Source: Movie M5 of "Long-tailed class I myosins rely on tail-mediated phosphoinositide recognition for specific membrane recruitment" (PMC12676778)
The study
The authors compare three long-tailed class I myosins (myosin-1B, -1C and -1D), motor proteins that can bind actin and membrane lipids. They measure how the tails bind phosphoinositides, actin filaments and microtubules, and film tagged myosins in living Dictyostelium discoideum cells during endocytosis and cell division.

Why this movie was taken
It belongs to the part on mitosis and follows myosin-1D in living cells. According to the matching figure the protein is YFP-myosin-1D (AX2 cells were used throughout); no drug treatment is mentioned. There is one panel, a confocal time-lapse in a single grey channel. The grey scale appears inverted, so darker should mean more YFP signal; the paper does not state this. No separate marker for DNA, membrane or microtubules is shown. The printed clock (min:sec) runs from 00:00 to 03:40 over 221 frames, so about 1 s per frame; the related figure series used 25 s intervals. The bar in the frames reads 10 µm, although the caption says 5 µm.

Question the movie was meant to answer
Where in the cell is myosin-1D during mitosis, and does its distribution change over time?

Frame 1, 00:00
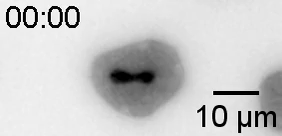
A Dictyostelium amoeba is dividing, and its YFP-myosin-1D is strongly concentrated on what is probably the mitotic spindle. Myosin-1D is a single-headed motor: its head works on actin, while its long tail can bind acidic membrane lipids and additional actin. Such motors usually serve the cell cortex and endocytic cups. In this amoeba mitosis is semi-closed: the nuclear envelope largely persists while microtubules from two spindle poles form a spindle inside it, separate the chromosomes, then lengthen to push the two sets apart before an actomyosin furrow cuts the cell. Earlier work placed the related myosin-1C on spindle microtubules, so the movie asks whether myosin-1D also goes there, and whether it stays, redistributes or returns to the cortex.

The cell is rounded and has no furrow. Its myosin-1D forms a dumbbell of two dense lobes joined by a thinner bridge, as expected if it coats two half-spindles or surrounds separating chromosome masses, so early to mid anaphase is likely. Without DNA or tubulin markers, I cannot separate microtubule binding from filling of a constricting nucleus. The remaining myosin-1D is diffuse in the cytoplasm, with no obvious cortical enrichment. The structure spans about half the cell's width, a comparison unaffected by the conflicting scale values.

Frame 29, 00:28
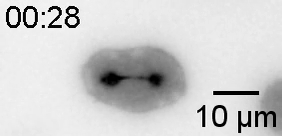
The spindle is elongating, which is probably anaphase B: antiparallel microtubules sliding apart in the midzone drive the two poles outward. The centres of the myosin-1D masses move steadily to about 1.7 to 1.8 times their starting separation in 28 s. The bridge between them tapers, then becomes a thin, straight thread, faintest in the middle. A thread this straight suggests that some myosin-1D lies along the central microtubule bundle, though a narrow neck of nuclear envelope or nucleoplasm could look the same. Most of the protein travels with the two end masses, probably the daughter nuclei with their half-spindles, rather than staying at the midzone.

The cell mainly narrows, losing about a sixth of its width across the spindle, while it lengthens by only a few per cent along it, so the spindle is growing inside a cell that has barely begun to stretch. From about 19 to 23 s, one side dips gently over the midzone, perhaps the first sign of furrowing, where astral or central-spindle signals would direct myosin II contraction. Myosin-1D is not visibly enriched at this dip or at the polar cortex.

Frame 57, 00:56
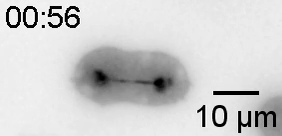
The spindle is still lengthening at a nearly steady pace, only somewhat slower than at the start, so anaphase B is still fully under way. The myosin-1D masses separate by more than another third, at an almost constant rate through these 28 s. The cell lengthens only about a tenth, so the poles move closer to its ends.

The myosin-1D thread gets thinner and uneven but still joins both masses. It bends slightly at 47 s, and the whole axis then tilts with both masses attached. This fits a stiff microtubule bundle carrying myosin-1D, with astral microtubules perhaps turning it from the cortex, though a drawn-out nuclear neck remains possible. The dense parts of the masses shrink and develop ragged edges, with a small satellite on the outer side of one from about 42 s, possibly a centrosome or aster; focus could contribute.

The earlier one-sided dip had flattened by 47 s, so it was not a steadily advancing furrow. By 56 s shallow indentations on both sides mark a more convincing onset, with no visible myosin-1D enrichment there.

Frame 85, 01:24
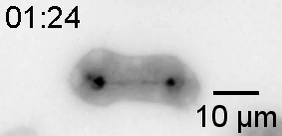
The spindle keeps its pace until about 01:10 and then slows, probably as anaphase B nears its end. The myosin-1D masses separate by another fifth, with much of that gain in the first 10 s, while the cell lengthens by a little under a tenth.

The myosin-1D thread stays straight and connected but fades, leaving discontinuous denser stretches. The protein may be leaving a central microtubule bundle that is thinning as its overlap shrinks, though slight defocus could add to the fading.

Each mass resolves into a compact, dense core at the end of the thread and fainter, ragged material reaching toward the cell pole, almost a small crescent on one side at 01:19. The core could be a spindle-pole region, and the outer material an aster or part of the daughter nucleus. Because it now appears at both ends, the earlier satellite was probably not a one-sided oddity.

The waist narrows by about a seventh and is concave on both sides, so furrowing is progressing. Myosin-1D is not visibly enriched there, giving no sign that it gathers at the contracting cortex.

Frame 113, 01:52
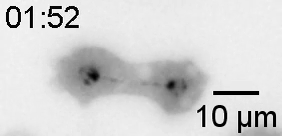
The amoeba has moved into cytokinesis, with cell-shape change now outpacing spindle elongation. The myosin-1D cores barely separate until 01:38, gain a small step by 01:43, and end only about a tenth farther apart. The cell, however, lengthens by nearly a fifth as irregular protrusions open at its poles, and its waist narrows by about a third. Actin-driven crawling of the daughters probably now helps myosin II pinch the furrow. Myosin-1D accumulates visibly at neither site, though weak recruitment could be hidden in the diffuse signal.

The thread almost vanishes by 01:38 and reappears by 01:43, so its earlier fading need not mean that protein was leaving; a tilt out of focus is enough. By 01:52 it is slightly bent, with a gap near the furrow, consistent with a thinning microtubule bundle.

Beyond each core, myosin-1D resolves into patchy, partly curved clumps facing the pole, perhaps astral or perinuclear. A pale, YFP-excluding vacuole at one pole disappears by 01:43, either discharging or leaving focus.

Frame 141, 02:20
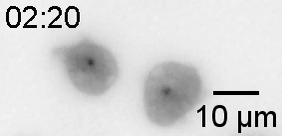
Cytokinesis finishes in the imaged plane, and much of the clustered myosin-1D leaves view as the daughters separate. The waist thins to a faint strand by 02:11 and is gone by 02:15, although a very fine bridge could be out of focus. The daughters are rounder where they face each other. Both make protrusions away from the division plane, probably actin-driven: one has jagged points that retract by about 02:18, while the other extends a thin process from 02:15. Myosin-1D does not visibly gather at the furrow, the new ends or the protrusions.

The myosin-1D thread breaks into short stubs by 02:01 and is not visible by 02:06, before the bridge is lost, consistent with central-spindle disassembly. In other Dictyostelium cells the spindle breaks down anywhere between furrow onset and shortly before abscission [PMC10216430].

The clumps, partly ring-like around a paler centre at 02:01, shrink sharply between 02:06 and 02:11 in both daughters, leaving essentially one small focus each by 02:20. Cytoplasmic signal persists, so bleaching is unlikely. Release into the cytoplasm and movement of the clusters out of the thin focal plane would look alike, so this is not yet proof of loss at mitotic exit. Each focus is probably the centrosome, which organises interphase microtubules beside the nucleus, but no marker confirms this.

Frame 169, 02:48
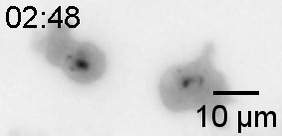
The daughters are crawling apart as separate cells, and each still holds a myosin-1D cluster at its centre. The gap between them grows to about two and a half times its starting width. About a quarter of that gain appears in one step between 02:39 and 02:40, when both daughters also change shape far more than between any other pair of frames. A stretch of time was probably left out there although the printed clock advances by 1 s, so rates across this point cannot be trusted.

Before the step, one daughter slowly pushes a lobe from its far side while the other stays squarish. After it, the lobe is much larger and the main body smaller and rounder, so cytoplasm probably flowed into the lobe, and the squarish sister already carries a pointed protrusion. Actin assembly probably drives both, yet myosin-1D stays diffuse there, with no visible return to the cortex.

Centrally, the foci blur until 02:29, then regain dense material within a few seconds of 02:34 in both daughters, before the step, and both are strong by 02:48. Clusters moving back into the focal plane would explain such a quick, shared return, although renewed recruitment is possible.

In one daughter, a dense core with a fainter arc partly encloses a paler area at 02:34 and 02:48. That would fit a centrosome beside a nucleus with myosin-1D around its rim, but clustered vesicles could look similar. The other daughter has small spots beside its core.

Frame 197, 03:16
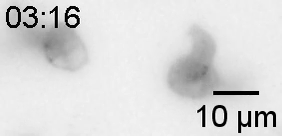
The daughters have become polarised, crawling amoebae, and one carries its myosin-1D core forward with it. The gap between them widens by more than half. In that daughter, the core moves from the rounded rear toward the leading lobe, is compact at 03:02, then fades almost completely by 03:16. A short, fine myosin-1D streak trails behind it from about 02:55 to 03:07, possibly along a microtubule, which would fit a centrosome moving with the nucleus.

The rear of this daughter then pales, leaving a thin rim. A large YFP-excluding vacuole, perhaps the contractile vacuole, could press the cytoplasm against the cortex; the rim alone does not show cortical recruitment.

The sister keeps its core-and-arc until about 03:12, several seconds after the other daughter's core has dimmed, then only faint spots remain. The first daughter's outline blurs as its core fades, so a change of height or focus probably hides much of it. The sister's outline stays sharp, so its clusters either moved out of the imaged plane or dispersed. Its two protrusions diverge: one broadens into a curved pseudopod while the other fades, retracting or leaving focus. Myosin-1D remains diffuse in the pseudopod.

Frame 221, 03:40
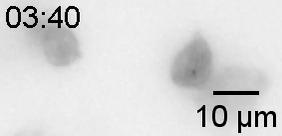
The daughters keep reshaping as crawling cells, and myosin-1D remains in central clusters in at least one of them. In the teardrop-shaped sister, spots strengthen into a dense, curved row by 03:28, disperse from view by 03:36, and leave one small focus by 03:40. The earlier fading was therefore not lasting release; focus or cluster movement probably explains much of it, and the last focus could be a centrosome.

This sister's curved pseudopod shortens to a pointed tip. A YFP-excluding vacuole grows in its rear, is distinct from about 03:26, and is gone by 03:38, by discharge or a focus change. From about 03:21 a broad, blurred object enters the field from beyond the sister, advances until it overlaps the remnant of her second protrusion by about 03:32, and is most likely a neighbouring cell passing out of focus.

In the other daughter, the pale rear resolves into two YFP-excluding compartments that disappear one after the other by 03:40, as contractile vacuoles emptying would, or by leaving focus. The thin rim goes with them, supporting compressed cytoplasm rather than cortical recruitment.

Over the movie, myosin-1D follows the probable spindle and then pole-associated clusters, without visible furrow enrichment.

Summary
Dictyostelium divides by semi-closed mitosis: a microtubule spindle separates the chromosomes, then an actomyosin furrow splits the cell. YFP-myosin-1D, an actin motor with a lipid-binding tail, mostly follows the probable spindle here. At 00:00 it forms a dense dumbbell in a rounded cell, probably in anaphase. By 00:56 the two masses have moved to more than twice their starting separation, joined by a thin, straight thread, as expected if sliding central microtubules push the poles apart. Elongation holds a nearly steady pace to about 01:10, then slows and almost stalls from 01:24 to 01:38. A two-sided furrow begins near 00:56 and deepens while protrusions open at the cell poles, so cortical contraction and probably daughter traction take over; in models of Dictyostelium division either force can start a furrow [PMC3343096]. By 01:52 the masses lie more than three times their starting distance apart, each a dense core with patchy material toward the cell pole. The thread breaks up by about 02:01, and the daughters separate in the imaged plane by 02:15. They crawl apart, and central clusters fade and return until 03:40, partly through focus changes. An abrupt jump in both cells at 02:39–02:40 suggests missing time, so later clock times and rates are uncertain.

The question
The movie answers partly. Myosin-1D's distribution clearly changes: a dumbbell (00:00) becomes two masses joined by a thread (00:56), then cores with poleward clumps (01:52), then central clusters in the daughters (02:48) and a last small focus in one (03:40). The rest stays diffuse in the cytoplasm, with no visible enrichment at the furrow, poles or protrusions. In the same study's macropinocytosis movie, myosin-1D stands out at cups on the cell surface, so strong cortical recruitment can be seen with such a tag. The geometry strongly suggests the spindle and its poles, but without tubulin, centrosome or nuclear markers it cannot separate microtubule binding from nuclear or perinuclear signal. Prophase and metaphase are not shown, so when recruitment begins is unknown, and focus changes leave the timing of release uncertain.

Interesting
First, the dense core faces the midzone, with fainter clumps or arcs on its poleward side (01:52), and core-and-arc patterns appear again after division (02:48). The core could be a spindle pole, or a half-spindle inside the nucleus, and the arc a nuclear rim, aster or vesicles. The pattern is fairly certain, its identity is not. Imaging with tubulin, centrosome and nuclear-envelope markers would tell.

Second, myosin-1D shows no visible furrow enrichment while the waist contracts. The spindle might sequester it from the cortex, or furrow lipids might not recruit it. I am moderately sure of the absence, since weak recruitment could be hidden. Co-imaging with myosin II and a cytosolic reference, plus tail mutants, would test this.

Third, clusters in both daughters fade near 02:06–02:29 and return from about 02:34. Their outlines stay equally sharp, so gross defocus is not the cause; a small focal shift or clusters moving in depth is likeliest, but coordinated release and re-recruitment at mitotic exit is possible. Fast z-stacks with a centrosome marker would decide.

